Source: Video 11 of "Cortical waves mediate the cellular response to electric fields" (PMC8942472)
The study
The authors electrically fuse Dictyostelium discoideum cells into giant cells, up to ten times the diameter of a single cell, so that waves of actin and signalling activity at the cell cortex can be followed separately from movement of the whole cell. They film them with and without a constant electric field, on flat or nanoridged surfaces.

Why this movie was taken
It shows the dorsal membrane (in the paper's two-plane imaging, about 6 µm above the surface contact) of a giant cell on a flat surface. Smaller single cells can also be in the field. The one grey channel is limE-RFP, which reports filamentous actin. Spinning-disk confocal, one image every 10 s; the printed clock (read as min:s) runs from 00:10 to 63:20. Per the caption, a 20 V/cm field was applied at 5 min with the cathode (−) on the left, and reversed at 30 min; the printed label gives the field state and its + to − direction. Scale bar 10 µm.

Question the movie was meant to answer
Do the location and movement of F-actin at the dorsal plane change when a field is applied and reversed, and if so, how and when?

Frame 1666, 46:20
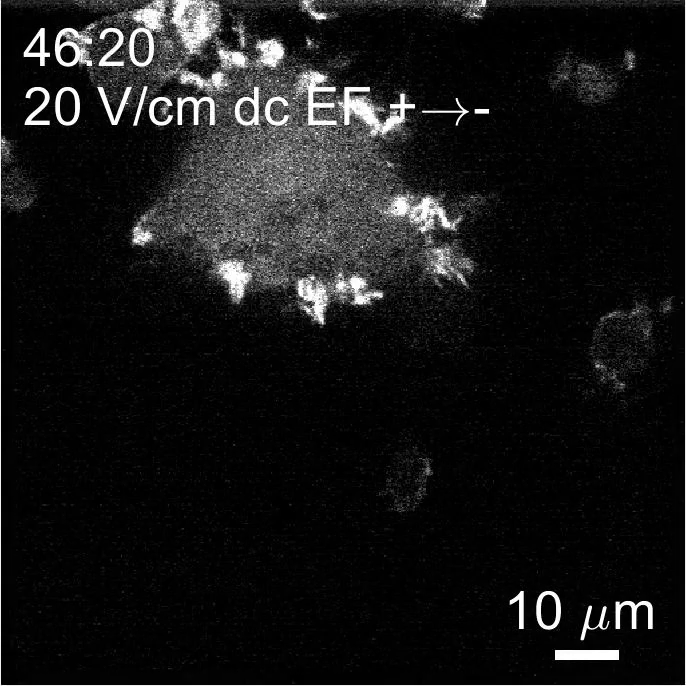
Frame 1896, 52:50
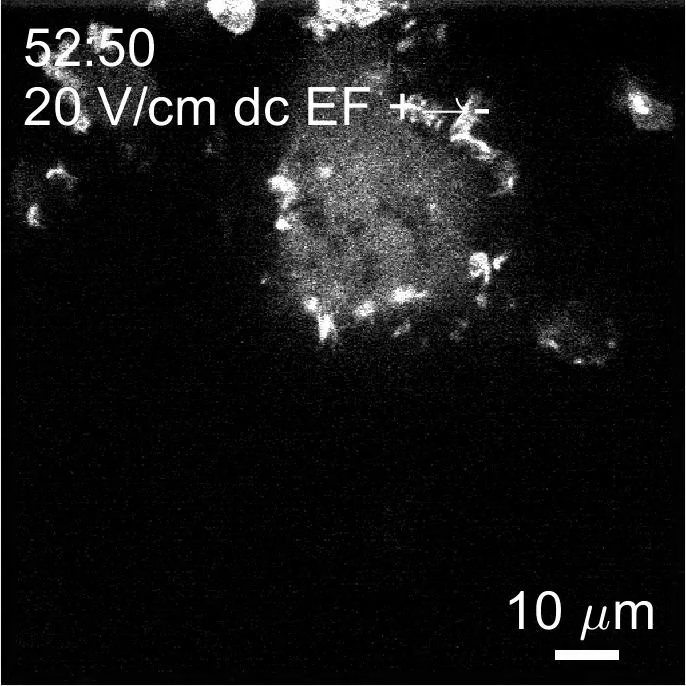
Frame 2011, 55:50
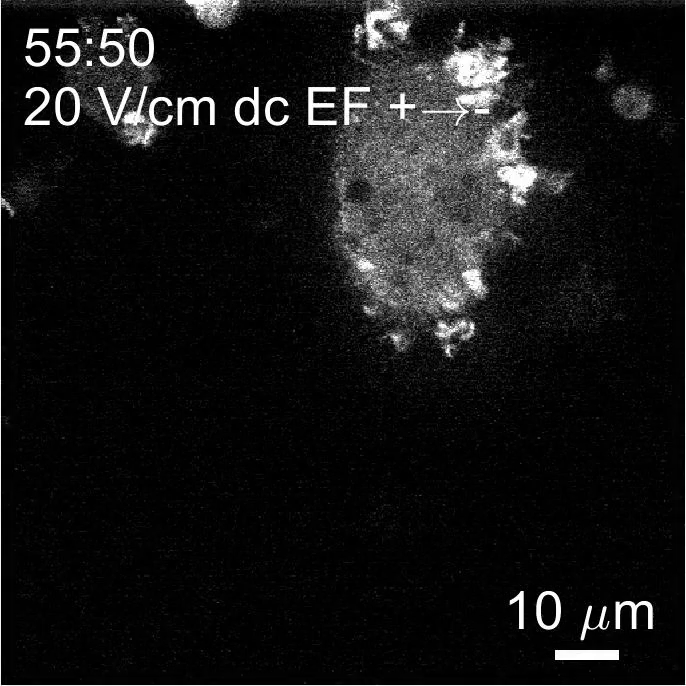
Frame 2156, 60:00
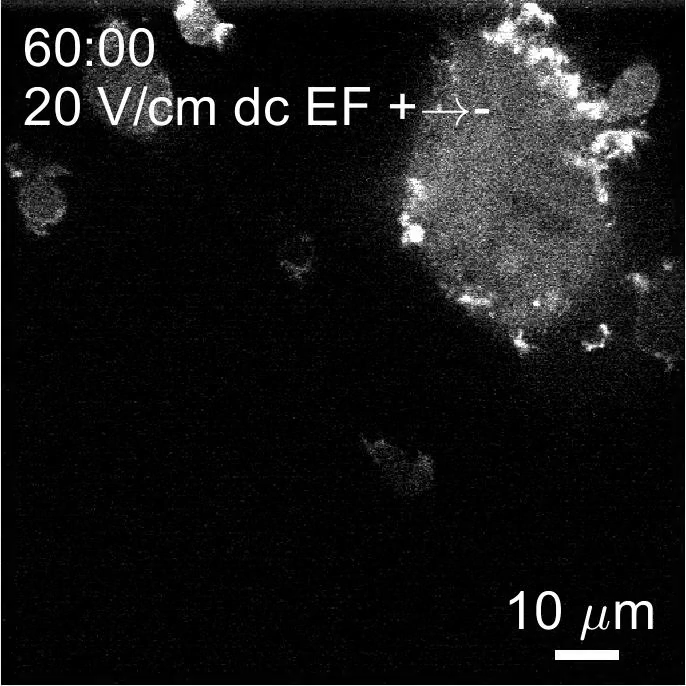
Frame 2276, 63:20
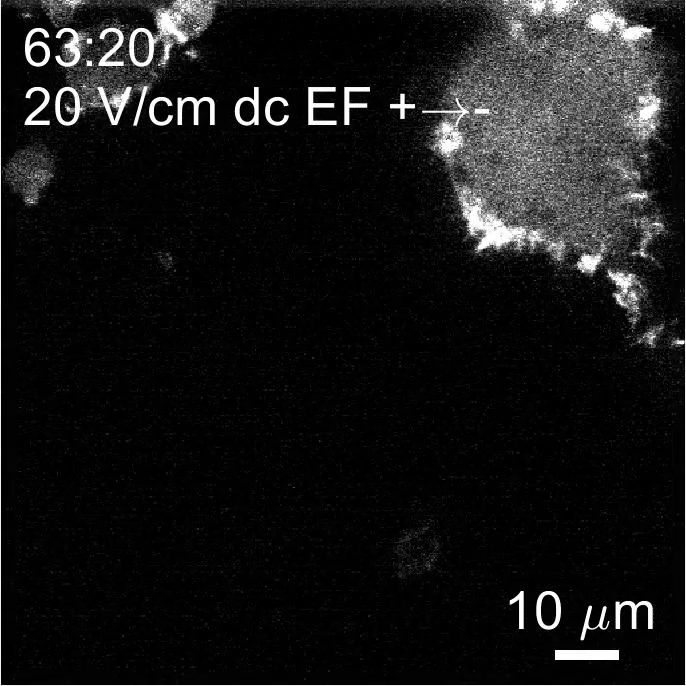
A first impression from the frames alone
Renewed F-actin at the rear coincides with slowed or stalled retraction. Seen: the anodal edge almost stops while patches line it (50:00-52:00), withdraws again when it clears by about 54:50, slows while patches build (about 58:40-60:00), moves while bare (to 62:00), and slows when a dense band returns (62:50-63:20). Established: branched actin and myosin II cortex tend to oppose each other. Inference: the rear may toggle between contractile and protrusive states rather than being held inhibited by the field.

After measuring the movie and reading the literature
One rear pause begins before its actin brightens
In one giant amoeba moving in an electric field, the rear edge stopped once for about two minutes while an actin patch swept along it, but slowing began about a minute before the actin brightened in this plane and the edge was moving again while actin remained, so actin as a lasting brake is not shown.

The claim is that, late in the reversed field, the rear (anodal) edge of the giant cell stalls whenever F-actin lines it and withdraws when bare, so that the rear toggles between contractile and protrusive states. What is missing comes first: no myosin reporter was recorded, and no second cell shows the relation (0 of 1, Video 12).

Of three slow-downs, one is clear. From 50:00 to 52:00 the rear moved at 0.19 µm/min, against about 3.5 before and after, while a bright patch travelled up the edge. Parts of the rear pushed outward. The stall is also in Video 10, by position and clock the basal plane of the same cell, so the patch shifting a threshold did not create it. The second is modest, and basal slowing came first. The third is not there at the stated time: in the last 30 s the rear withdrew at 4.6 µm/min under the dense band. A slow-down did come just before, at 62:00-62:50, with rising actin, and that favours the reader.

In the clear event, slowing began a median 70 s before the local actin rise, and withdrawal resumed while patches still lined the upper rear. The cathodal edge paused too, so a whole-cell pause is a serious rival. Across the window the correlation is -0.15, and about zero without that event. Dorsal speed was below its median in 3 of 3 actin-rich periods, but basal speed in only 1 of 3. The relation is weak, not absent.

A simple account is that waves reach the margin, push it, and appear on the dorsal side late, as described for oscillatory Dictyostelium cells (PMC8666840). By eye a basal wave and bulge stand at the rear around 58-60 min. I tested it: basal actin near the rear goes with slow basal edges at zero lag, marginally, but does not lead the slowing, and does not lead dorsal actin beyond chance. The account is therefore plausible, not shown.

The source paper states that limE enhancement goes with protrusions, plots boundary speed including some protrusion on the anodal side, and shows rear waves under a field. In the parts read it does not time rear stalls against rear actin. What is left as new is the timing of one clear event in one cell. A useful next test would be basal PIP3, myosin II and edge speed in several cells, counting how many rear stalls follow a wave.

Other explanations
(a) Whole-cell pause, rear actin incidental: about 30%. For: in 50-52 min both edges and the centre stopped; left and right dorsal speeds correlate at 0.45; in 62:00-62:50 the cathodal edge also backed up. Against: in 58:40-60:00 the centre moved at 2.89 while the rear slowed; basal left-right correlation is only 0.14.

(b) The first reader's brake or toggle: about 20%. For: top-decile limE goes with slower retraction; dorsal speed was below median in 3 of 3 limE-high periods; the 62:00-62:50 slow-down came with rising limE; Video 11's earlier segments lean this way. Against: slowing comes first, retraction resumes under patches, the final dense band retracts fast, basal speed agrees in only 1 of 3 periods, Video 12 shows nothing. The contractile half cannot be tested without myosin.

(c) Segmentation artefact: about 10% as full explanation. For: the lag curve is derivative-like, and the loosest threshold weakens it. Against: stall 1 is in the dim-haze outline (37.0, 37.0, 36.6, 37.3 µm) and in the basal outline. It probably inflates the local correlation.

(d) Drift or focus: low. A small cell in Video 10 near x = 59 µm shows no -3 µm shift in 50.5-52 min, but there is no fixed fiducial.

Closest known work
Nearest: PMC8666840 (opened by passages). Dictyostelium actin waves expand the basal surface at the perimeter, then leave the basal plane; actin reaching the membrane pushes off, and myosin contracts. Same: wave-driven outward push. Differs: single cells, no field, no stalling rear. Left as new: only the timing of one clear rear stall in one electrotaxing giant cell.

PMC7380942 (opened by passages): GTPase waves from the front reach the rear, with RhoA spikes and tail retraction. Differs: mammalian cells, and retraction rather than a stall.

PMC6413885 (opened by passages): wave properties set protrusion type; giant cells included. Differs: no field, no rear stall in the passages read.

PMC9563996 (opened by passages): basal waves drive fan-shaped motion. Differs: no field.

PMC6926487 (not opened, abstract): rear Rac without WASP alters polarity and speed. Differs: mutant.

PMC12824319 (not opened, abstract): polarity in giant Dictyostelium made another way.

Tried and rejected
- Sustained brake: -0.15 overall, -0.01 without episode 1; absent in Video 12.
- Dorsal limE against basal edge speed: -0.01 at zero lag.
- Basal wave leading the stall: not found. Basal rear-edge limE does go with slow basal edges in the top decile (1.51 against 2.6-3.2), which favours some actin-speed link.
- Regression on limE and its rate: rate term at least as large in all three outlines.
- Segmentations: four agree; the loosest loses the lag structure at its own edge.
- The SDF series could not score 62:30-63:20, so slopes were used.
- Objects at (84.3, 91.4) and (79.8, 91.5) in a check are the printed label, not drift markers.

